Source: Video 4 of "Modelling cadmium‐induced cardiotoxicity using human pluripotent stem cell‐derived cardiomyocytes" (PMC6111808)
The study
The authors differentiate H9 human embryonic stem cells into cardiomyocytes (H9-CMs), expose them to cadmium chloride (CdCl2), and examine their morphology, survival, electrical activity, gene expression and signalling.

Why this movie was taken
It belongs to a set of three clips following the morphology of beating clusters of H9-CMs given different doses of CdCl2 (0, 30 or 100 µM) for 24 h. This file is most likely the 30 µM clip, but no dose is printed in the frames and the match rests mainly on file order; the 0 µM clip is the main alternative. It is a single transmitted-light view, apparently phase contrast, with no fluorescent marker, so brightness does not report any molecule. Black bars at both sides are not part of the field. No clock or scale bar is visible in the frames supplied, and the frame interval is not stated. It is unsure whether the clip is a short recording made around the 24 h point or a time-lapse. Many frames are duplicates (about 111 distinct of 486).

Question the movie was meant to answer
What do the shape, attachment and beating of H9-CMs look like at this CdCl2 dose?

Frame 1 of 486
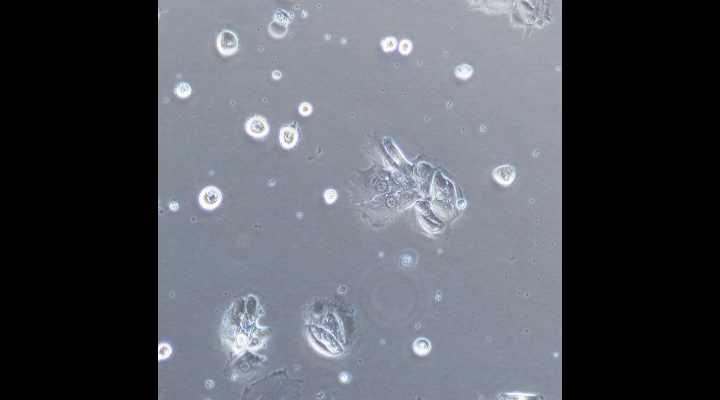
These are cardiomyocytes derived from human embryonic stem cells, plated sparsely so that they gather into small islands. In such cells generally, spontaneous depolarisation opens calcium channels, calcium release from internal stores drives the sarcomeres to shorten, and gap junctions let neighbours fire together; adhesions to the dish and to each other carry the force. Cadmium can block calcium channels, bind thiols and provoke oxidative stress, so it could weaken beating, adhesion or survival. No dose is printed, but this clip's place in the paper's series, directly after the monolayer and freshly digested cells, makes it most likely the untreated culture against which the cadmium doses are judged.

The islands are attached. In the largest, in mid-field, thick, refractile, elongated cells press against thin, spread cells whose round nuclei are visible and whose ragged margins grip the dish; these flat cells may be less mature myocytes or non-myocytes. Of two smaller islands, one carries a pair of dark, elongated lobes beside flat cells (the lobed island) and the other packs its thick cells on a narrow skirt (the compact island). Between islands, many single cells are rounded and strongly refractile, so they have little spread contact with the substrate; dissociation and recent plating can leave such cells without any toxin. One still frame cannot show whether any island or single cell is beating.

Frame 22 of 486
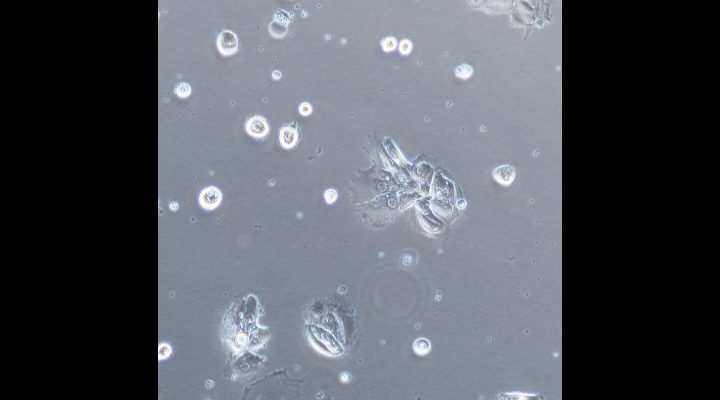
The central island shortens inward, most likely a heartbeat-type contraction. It is still through frame 11; by frame 15 both sides converge on the junction between flat and thick cells, gathering the cytoplasm there into sharp ridges. The flat-cell nuclei move toward the junction, and the inner part of the flat cells shortens by about 3%. The inner edge of the large thick cell is pulled the same way, so that cell is stretched across its width while its far edge and the island's ragged margins hold. The first visible shortening is therefore on the flat side and around the junction, which suggests that contractile cells lie there too. By frame 22 the junction itself has begun to shift back toward the thick cells.

The lobed island does the opposite: it is already drawn in at frame 1 and lets go by about frame 15. Its middle spreads and its dark lobes, stretched at first, shorten back. The compact island shows little movement.

The rounded cells are not all quiet: one far from the islands changes its inner contours within the first frames, and one off the flat side of the central island shifts slightly at frame 22. An abrupt, local change with fixed margins fits sarcomere shortening better than crawling, though calcium is not shown and relaxation of the central island is still to come.

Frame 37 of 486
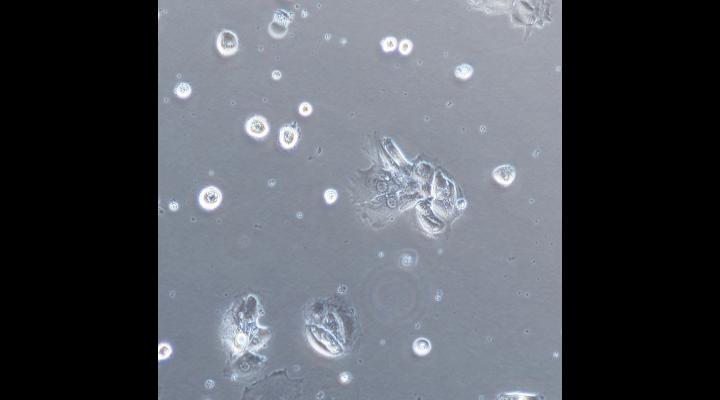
The central island is still contracting, but the work passes from its flat side to its thick side. The flat-cell nuclei reach their farthest point toward the junction at frames 26-32 and have begun to recoil by 37. Over the same frames the junction and the large thick cell's inner edge travel away from the flat cells, and the thick cell narrows by about 6% against a fixed far edge. The folds between flat and thick cells soften because this pull straightens the tract, not because the island has let go: the flat cells' inner cytoplasm, shortened at frame 15, is now longer than at rest.

A cell stretched passively at the start would return only to its resting width, so narrowing beyond it suggests that the thick cell is contracting itself, either excited later or building tension more slowly than its neighbours. Calcium imaging would be needed to tell these apart. The ragged margins stay anchored throughout.

The lobed island rests, and the compact island just begins to move at frame 37, so the three are not in step. The rounded cell far from the islands repeats its earlier change from frame 32, the first sign that a single, barely spread cell may beat.

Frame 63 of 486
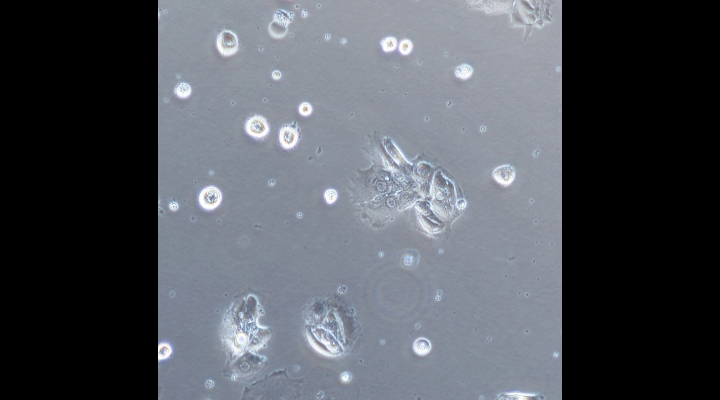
The central island relaxes and comes to rest, completing the first contraction-relaxation cycle. Every part is about half released by frame 41 and mostly released by 48, with a slow tail to 63. The flat-cell nuclei slide back out, the large thick cell regains its width, and the tract between them becomes broad and granular. Calcium is probably being cleared so that cross-bridges let go, while anchored margins and stretched cytoskeleton pull the cells back. From onset to release the beat lasted about 33 frames. A second shortening is still needed to show rhythm.

The compact island contracts while the central one relaxes. Its inner cells are drawn toward a long, ridge-like thick cell from about frame 41, and they remain drawn in at 63. The lobed island stays at rest. Each island thus appears to follow its own trigger.

Two groups cut off at the field's edge also begin to change shape, near frames 41 and 58. Among the single cells, the one far from the islands relaxes again by 48, and another rounded cell on the flat side starts a small contraction near 58.

The out-of-focus round cell beside the central island drifts only slightly and is probably floating, which suggests a short recording rather than hours of time-lapse. No cell detaches or breaks up.

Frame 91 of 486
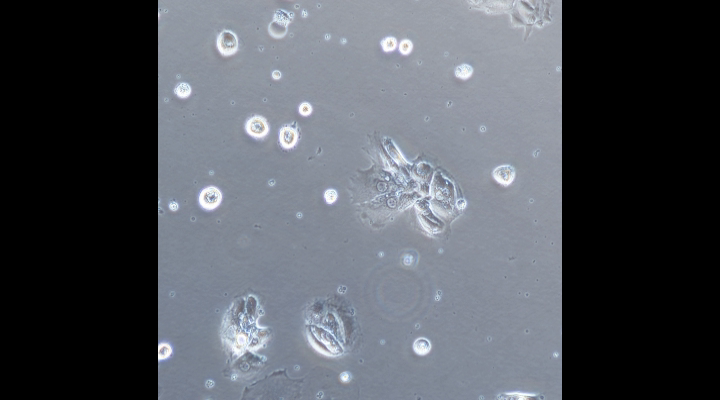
The central island shortens a second time, which supplies the repeat that was missing and makes spontaneous beating the best explanation. It rests through frame 80. By 84 both sides again converge on the junction, and at 91 short, sharp folds cross it while the large thick cell is pulled wider than at rest. The flat-cell nuclei move toward the junction and the margins stay put, so adhesions carry the load. The onset comes 69 frames after the first. The unstated frame interval prevents a beat rate.

The lobed island starts earlier, at about frame 69-73, and is fully contracted from 80 to 91. Its middle shortens by about 5%, drawing a flat cell up from one side and pulling the dark lobes long on the other; the lobes are stretched, so they look clearer when the island contracts. The compact island finishes its own beat by frame 73 and then rests. Three islands in three different phases argue for separate pacemakers rather than one shared rhythm.

The rounded cell far from the islands contracts for a third time at about frames 73-84, so it beats roughly every 37 frames, almost twice as often as the central island. Spreading on the dish is therefore not required for beating here.

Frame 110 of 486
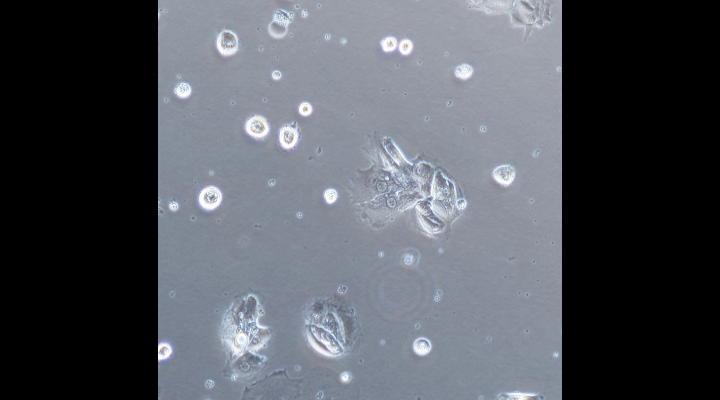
The central island passes through the second half of its second contraction and begins to relax only near the end. From frame 95 the junction is pulled toward the thick cells, the flat-cell nuclei are at their farthest near 99, and the large thick cell is narrowest at 106. The thick cell's inner edge moves away from the junction, and the folds loosen, because this cell is narrowing and pulling the tract straight; it is contraction, not release. By 110 all parts are about half released.

The same order as in the first beat, flat side and junction first and thick cell about 20 frames later, makes a one-off rearrangement of tension unlikely. It points to a repeatable internal sequence, either slow spread of excitation or slower force in the thick cell.

The lobed island is already letting go at frame 95 and is near rest by 106, while the central island is still pulling. The compact island is at rest.

Single cells keep their own time: the fast rounded cell contracts again from 106, one off the flat side of the central island from 91, and a small triangular cell beside its thick side draws in abruptly near 91 and releases slowly. No island loses attachment.

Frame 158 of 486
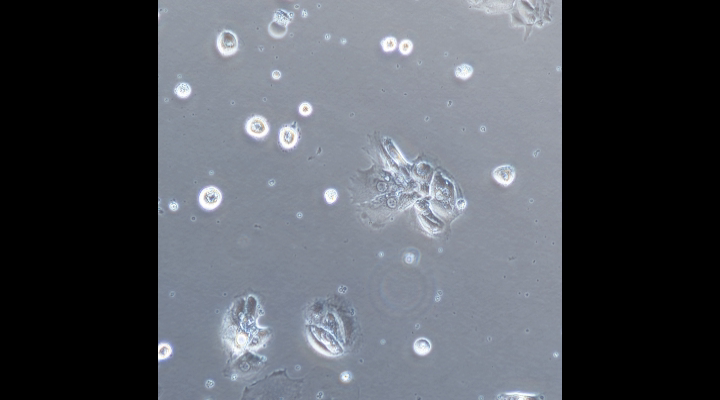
The central island finishes relaxing by about frame 117, rests through 147, and then shortens a third time. The tract stays broad and granular during rest, as expected while calcium remains low and the membrane probably drifts toward its next threshold. By 153 both sides converge on the junction, and at 158 the flat-cell nuclei have moved inward, sharp folds cross the junction, and the large thick cell is stretched toward it. The outer margins barely move. The flat side and junction again shorten before the thick cell does.

The three onsets, near frames 15, 84 and 153, are evenly spaced at 69 frames, so this pacemaker is regular. The rate in real time is unknown.

The compact island performs a whole beat, about frames 117 to 147, while the central island rests. The lobed island contracts at 158, about 85 frames after its last onset, and now follows the central island instead of leading it by 11-15 frames. That changed order is what unequal, independent rhythms produce, and it speaks against tight coupling. In other work, independently beating heart cells synchronise only after forming contacts, about 90 minutes later in rat cells [PMC517946]. No contact is visible here.

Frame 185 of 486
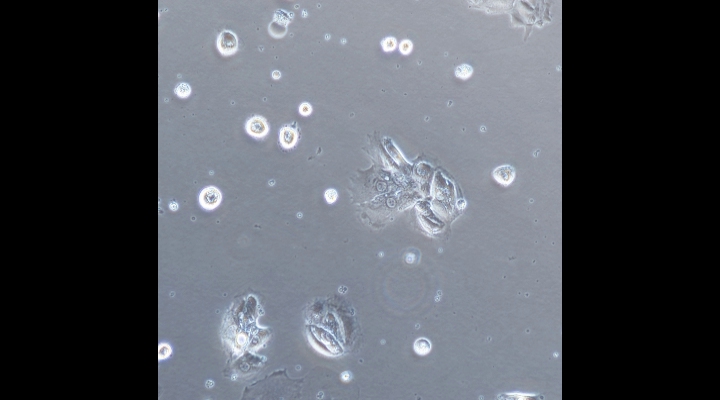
The central island completes its third beat. The pull passes to the thick side, and the large thick cell is narrowest at frame 175; the flat-cell nuclei have recoiled well by 179, and by 185 most of the island has released, as expected if sarcomeres let go while anchored margins and stretched cytoskeleton pull back. The flat side starts and stops first, and the thick cell last, for the third time.

From onset to release each of the three beats takes about 32-33 frames of a cycle of 69, just under half. If playback is uniform, that fraction does not depend on the unknown frame interval. Its constancy suggests that calcium release and clearance remain repeatable, with no trend toward prolonged contraction or failed relaxation.

The lobed island is fully contracted from about 164 to 175, its lobes drawn long, and it loosens from 179 to about 190. It overlaps with the central beat only because its start happened to fall five frames later. The compact island rests.

Single rounded cells beat too: the fast one contracts again near 179, and two neighbours on the flat side are partly through slower contractions of their own. No island loses its hold.

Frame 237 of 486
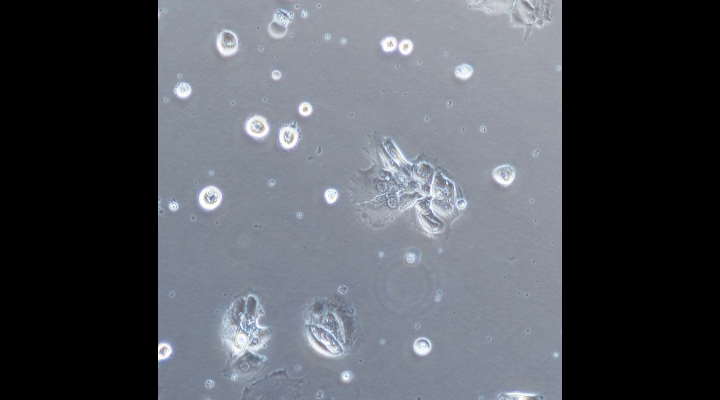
The central island rests and then makes its fourth contraction, so its pacemaker still reaches threshold and still triggers shortening. The tract between flat and thick cells stays broad and granular through frame 220; by 226 both sides converge on the junction, 73 frames after the previous onset and close to the earlier 69, so no beat is skipped. By 237 the large thick cell has started to narrow and is pulling the junction back.

The flat-cell nuclei are near their farthest inward point while the ragged margins hold, so the outer cytoplasm of these cells is stretched by about 3%. This outer skirt behaves as an elastic anchor. The inner flat cytoplasm shortened at 226, before the thick cell did, so contraction there is likely as well.

The compact island beats during the central island's rest, drawing in from about frame 190 and releasing by about 226. The lobed island starts only at 237, some 11 frames after the central island; it led at the second beat and followed by about 5 at the third. The steadily growing lag means that its cycle is longer, near 82 frames, and that the two are not driving each other. No island loses attachment.

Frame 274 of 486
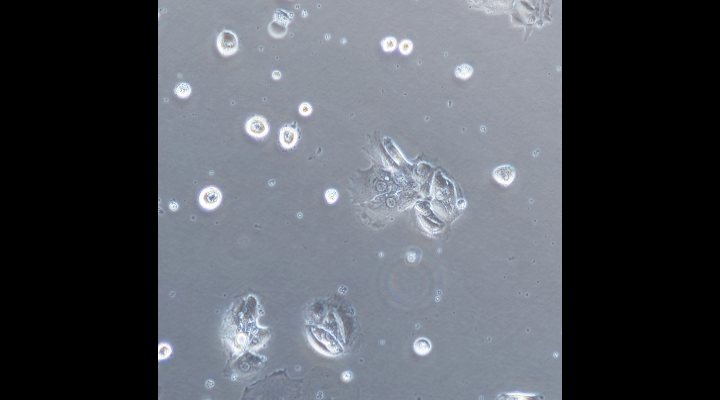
The central island finishes its fourth beat by relaxing and then rests. The large thick cell is narrowest at frame 248, when the flat cells' inner cytoplasm is pulled longest; most of the tension is gone between 252 and 259, and the tract is broad and granular by 274. The flat-cell nuclei slide back out and the thick cell regains its width, so the release reaches both sides.

Probably calcium has again been pumped back into stores and out of the cells, freeing myosin from actin, while stretched cytoplasm recoils against fixed margins. The beat lasted about 26-33 frames, as before, with no sign of a relaxation defect.

The lobed island is fully contracted at about 248-252, its dark lobes stretched by the pull from its middle, and it relaxes by 267 as the lobes shorten back. The compact island then starts its next beat near 274, when both other islands are quiet.

The rounded single cells continue their small, separate contractions: the fast one near 252, one on the flat side from 237, and another beginning near 274. Four central cycles have passed without visible loss of attachment.

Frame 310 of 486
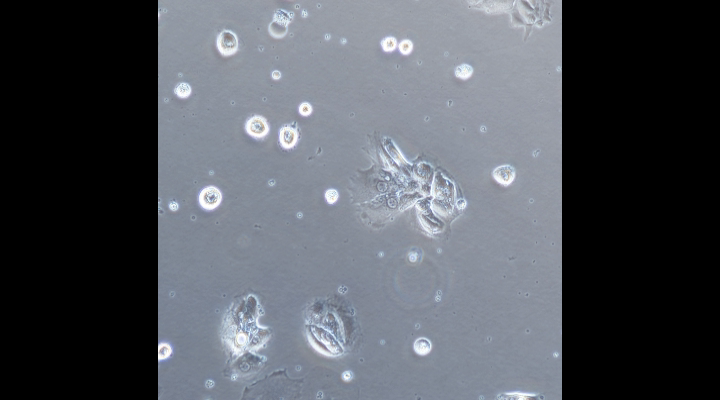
The central island stays at rest through frame 289 and then makes its fifth contraction. At 295 both sides converge on the junction, sharp folds form there by 300-306, and by 310 the pull has begun to pass to the thick side. The onset follows the last by 69 frames, so pacemaking remains regular.

At frame 310 the flat-cell nuclei are at their farthest inward point and the outer skirt of the flat cells is stretched most while the ragged margins hold. The spread cytoplasm beside the upper elongated cell appears as a long, straight ridge, so tension runs along several tracts toward the junction. These ridges could be passive folds, but they could also mark myofibrils, which would fit the early shortening of the flat side.

The compact island contracts at about frames 274-295 and is back at rest by 310, so it releases while the central island shortens. The lobed island rests throughout. Their order keeps changing from beat to beat, as separate pacemakers of unequal rate would do, and no bridge between islands is visible.

The fast rounded cell contracts again at about 295-306, by coincidence with the central onset.

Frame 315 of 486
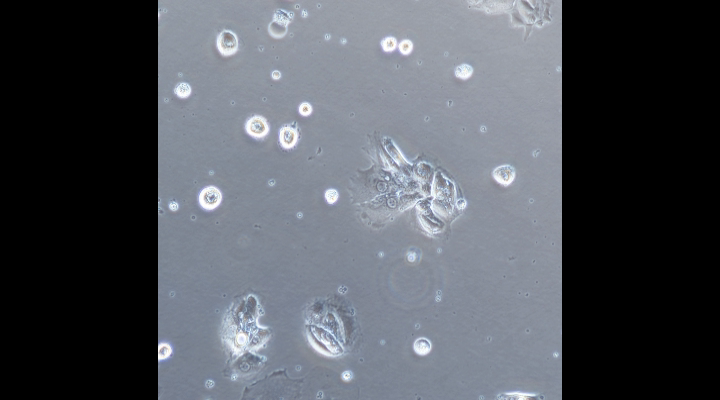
The central island is at the hand-over inside its fifth contraction: the flat side is letting go while the thick side pulls hardest. Between frames 310 and 315 the flat-cell nuclei edge outward by a good third of their excursion, but the junction and the large thick cell's inner edge move on in the opposite direction, and the thick cell is now at its narrowest. The tract between them loses sharp folds and looks broader because it is being stretched from both ends, with its inner part longer than at rest.

Calcium may therefore be falling in the flat side while cross-bridges in the thick cell are still working. A different start time or a slower force cycle in the thick cell would both explain this, and the movie cannot separate them. With the onset at 295, the beat is only about 20 frames old, so most of its release is still due.

The lobed and compact islands show no clear change over so short a step. The ragged margins hold, and the floating round cell continues its slight drift.

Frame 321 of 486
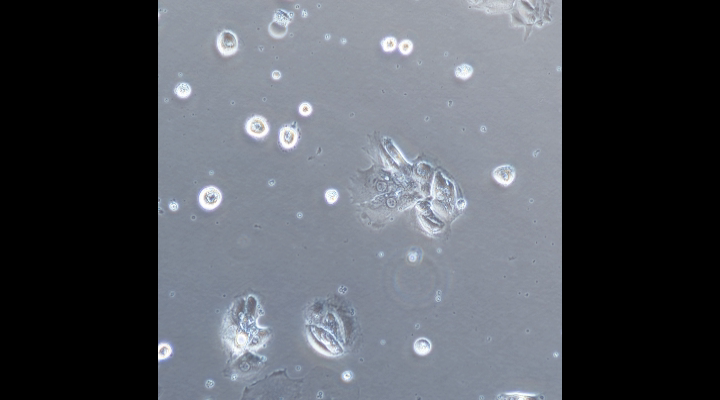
The central island now relaxes from its fifth contraction on both sides. The flat-cell nuclei have lost most of their inward shift, the zone at the junction is back near its resting length, and the large thick cell is beginning to regain its width, though it is still clearly narrowed. The thick cell lets go last, as it shortened last, so relaxation runs through the island in the same order as contraction. Calcium has probably fallen far enough for cross-bridges to detach, with anchored margins and stretched cytoplasm helping the cells recoil.

The lobed island does the reverse: it starts to contract at frame 321. Its dark lobes lengthen and separate more clearly, not because they relax but because the shortening middle of the island pulls on them, while the flat cell on the other side is drawn in. It begins about 26 frames after the central island, a much longer lag than at the previous beat, which is hard to reconcile with coupling and fits a separate, slower pacemaker.

The compact island rests. Margins hold, and the central contraction is ending on the same schedule as earlier ones.

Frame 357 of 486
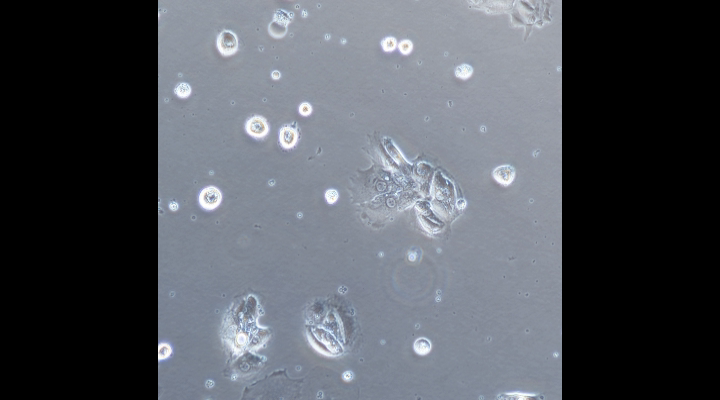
The central island completes its release by about frame 332 and then rests. The tract between flat and thick cells stays broad and granular through frame 357, and the flat-cell nuclei hold their outward positions. Calcium is probably low and the membrane drifting toward threshold, with the next beat due near frame 364 by its usual spacing.

The lobed island makes a complete beat during this rest. It is fully contracted at about 326-336, with its middle drawn in and its dark lobes pulled long and distinct, and it loosens between 343 and 351, so that at 357 the lobes have shortened back into a narrower, folded mass. That folded look is its resting shape. Contracting in full while the central island relaxes and rests, it cannot be closely driven by it.

The compact island starts its own beat near 347-351 and is drawn in at 357. Among the single cells, the fast rounded one contracts at about 332-343, and the small triangular cell beside the central island draws in near 336 for only the second time, about 245 frames after the first. Such unequal rates, from single cells and islands in one dish, show that excitability differs widely between them. Margins hold, and no cell detaches.

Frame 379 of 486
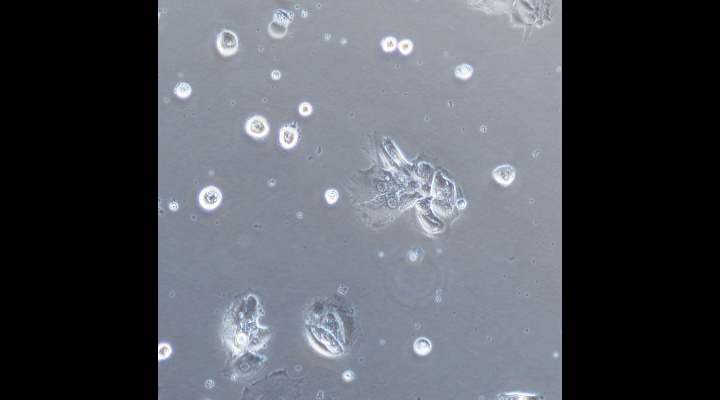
The central island makes its sixth contraction and is still shortened at frame 379. Both sides converge on the junction at 362, sharp folds form by 368, and by 379 the flat-cell nuclei are at their farthest inward point and the large thick cell has begun to narrow, pulling the junction back. The ragged margins hold while the outer flat cytoplasm is stretched. The pacemaker therefore still triggers shortening, and the adhesions still bear its load. The onset comes 67 frames after the fifth, within the 67-73 range of earlier intervals, so the rhythm is neither slowing nor speeding up.

The lobed island rests throughout, its last contraction already over. The compact island, drawn in at the start of this interval, releases by about 379, so it relaxes just as the central island reaches full tension. The two smaller islands are thus in different phases from the central one and from each other.

A group of cells at the field's edge also begins to draw in near 379. The fast rounded cell contracts again at about 368-379. No cell detaches.

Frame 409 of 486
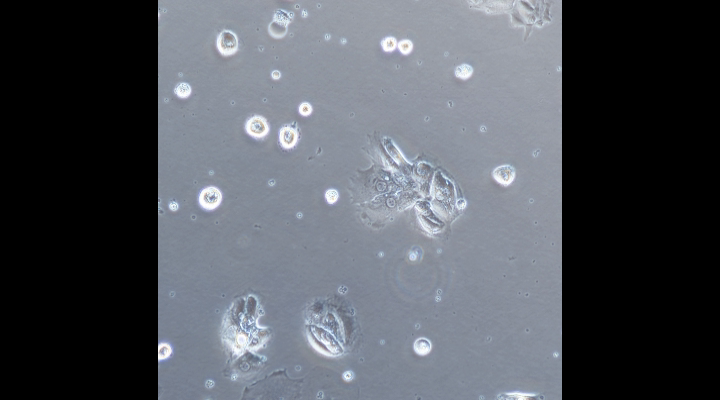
The central island ends its sixth contraction by relaxing and then rests, so its full cycle still works. The large thick cell is narrowest at about frames 383-390, after the flat-cell nuclei have already started back. By 394 the tract between flat and thick cells is broad and granular and most of the tension is gone, and by 405 the island is at rest. From onset to release this beat took about 32 frames, like the earlier ones, so there is no sign of prolonged contraction. Calcium is probably cleared and cross-bridges detach as before, with the anchored margins returning the cells to their resting shape.

The lobed island stays quiet until about 400 and then contracts at 405. By 409 its middle has shortened and its dark lobes are pulled long and separate, a sign of tension rather than release. It now fires about 43 frames after the central island, while that island rests, so the lag has grown at every beat since it led at the second. This steady slippage is the signature of two independent rhythms, about 69 and 83 frames long.

The compact island rests. A rounded cell off the flat side begins one of its small contractions near 405. No island loses attachment.

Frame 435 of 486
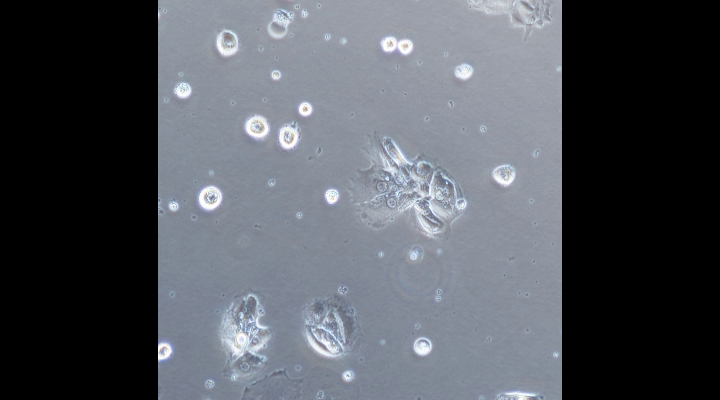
The central island rests and then makes its seventh contraction, so pacemaking, shortening and adhesion still work together. The tract between flat and thick cells stays broad and granular through frame 426. At 431 both sides begin to converge, and at 435 sharp folds cross the junction, the flat-cell nuclei have moved inward, and the large thick cell is stretched toward the junction while the ragged margins hold. The early phase again belongs to the flat side and the junction.

From the first onset to this one, the cycle averages 69 frames with intervals of 67 to 73, so the rhythm shows no slowing or drift.

The lobed island is fully contracted at about 416-420 and lets go from 426; by 435 it is close to rest, and its lobes have shortened back and drawn together. It relaxes as the central island shortens. The compact island begins another beat at 426 and is drawn in at 435; this time it overlaps with the central beat, which its longer cycle of about 77 frames would allow by chance.

A rounded single cell on the flat side also contracts from about 409, and its neighbour from about 426, each on its own schedule.

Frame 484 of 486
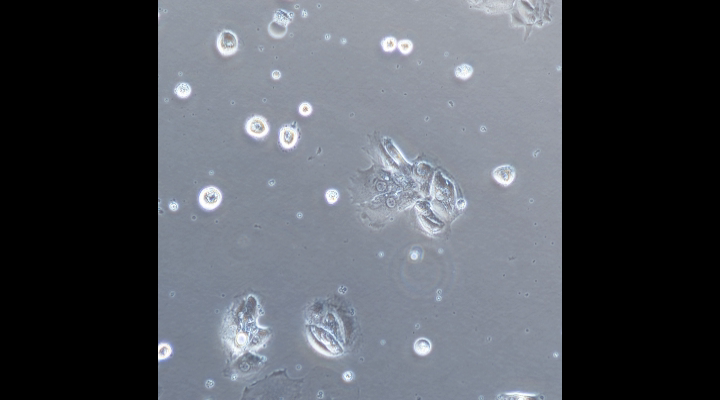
The central island completes its seventh beat and then rests until the end of the clip. The large thick cell is narrowest at about frame 458, when the flat-cell nuclei are already recoiling; by 463 most of the tension is gone, and by 484 the island is almost back to the shape of frame 1. From onset to release the beat took about 32 frames, the same as the first, so relaxation has not slowed. The next beat is due near frame 500, so the quiet ending is not arrest.

The compact island stays drawn in to about 452 and releases by 463. The lobed island rests throughout, its next contraction not yet due. Groups at the field's edge and several rounded cells continue to pulse: the fast rounded cell contracts for the last times near 441 and 478, and one off the flat side near 467.

Seven central contractions pass without visible detachment, so this island combines a regular pacemaker, a repeatable order of shortening and firm adhesion. As this is most likely the untreated culture, it shows the normal state rather than survival of a cadmium dose: stem-cell-derived cardiomyocytes beating island by island, and even cell by cell, before they have joined into one tissue.

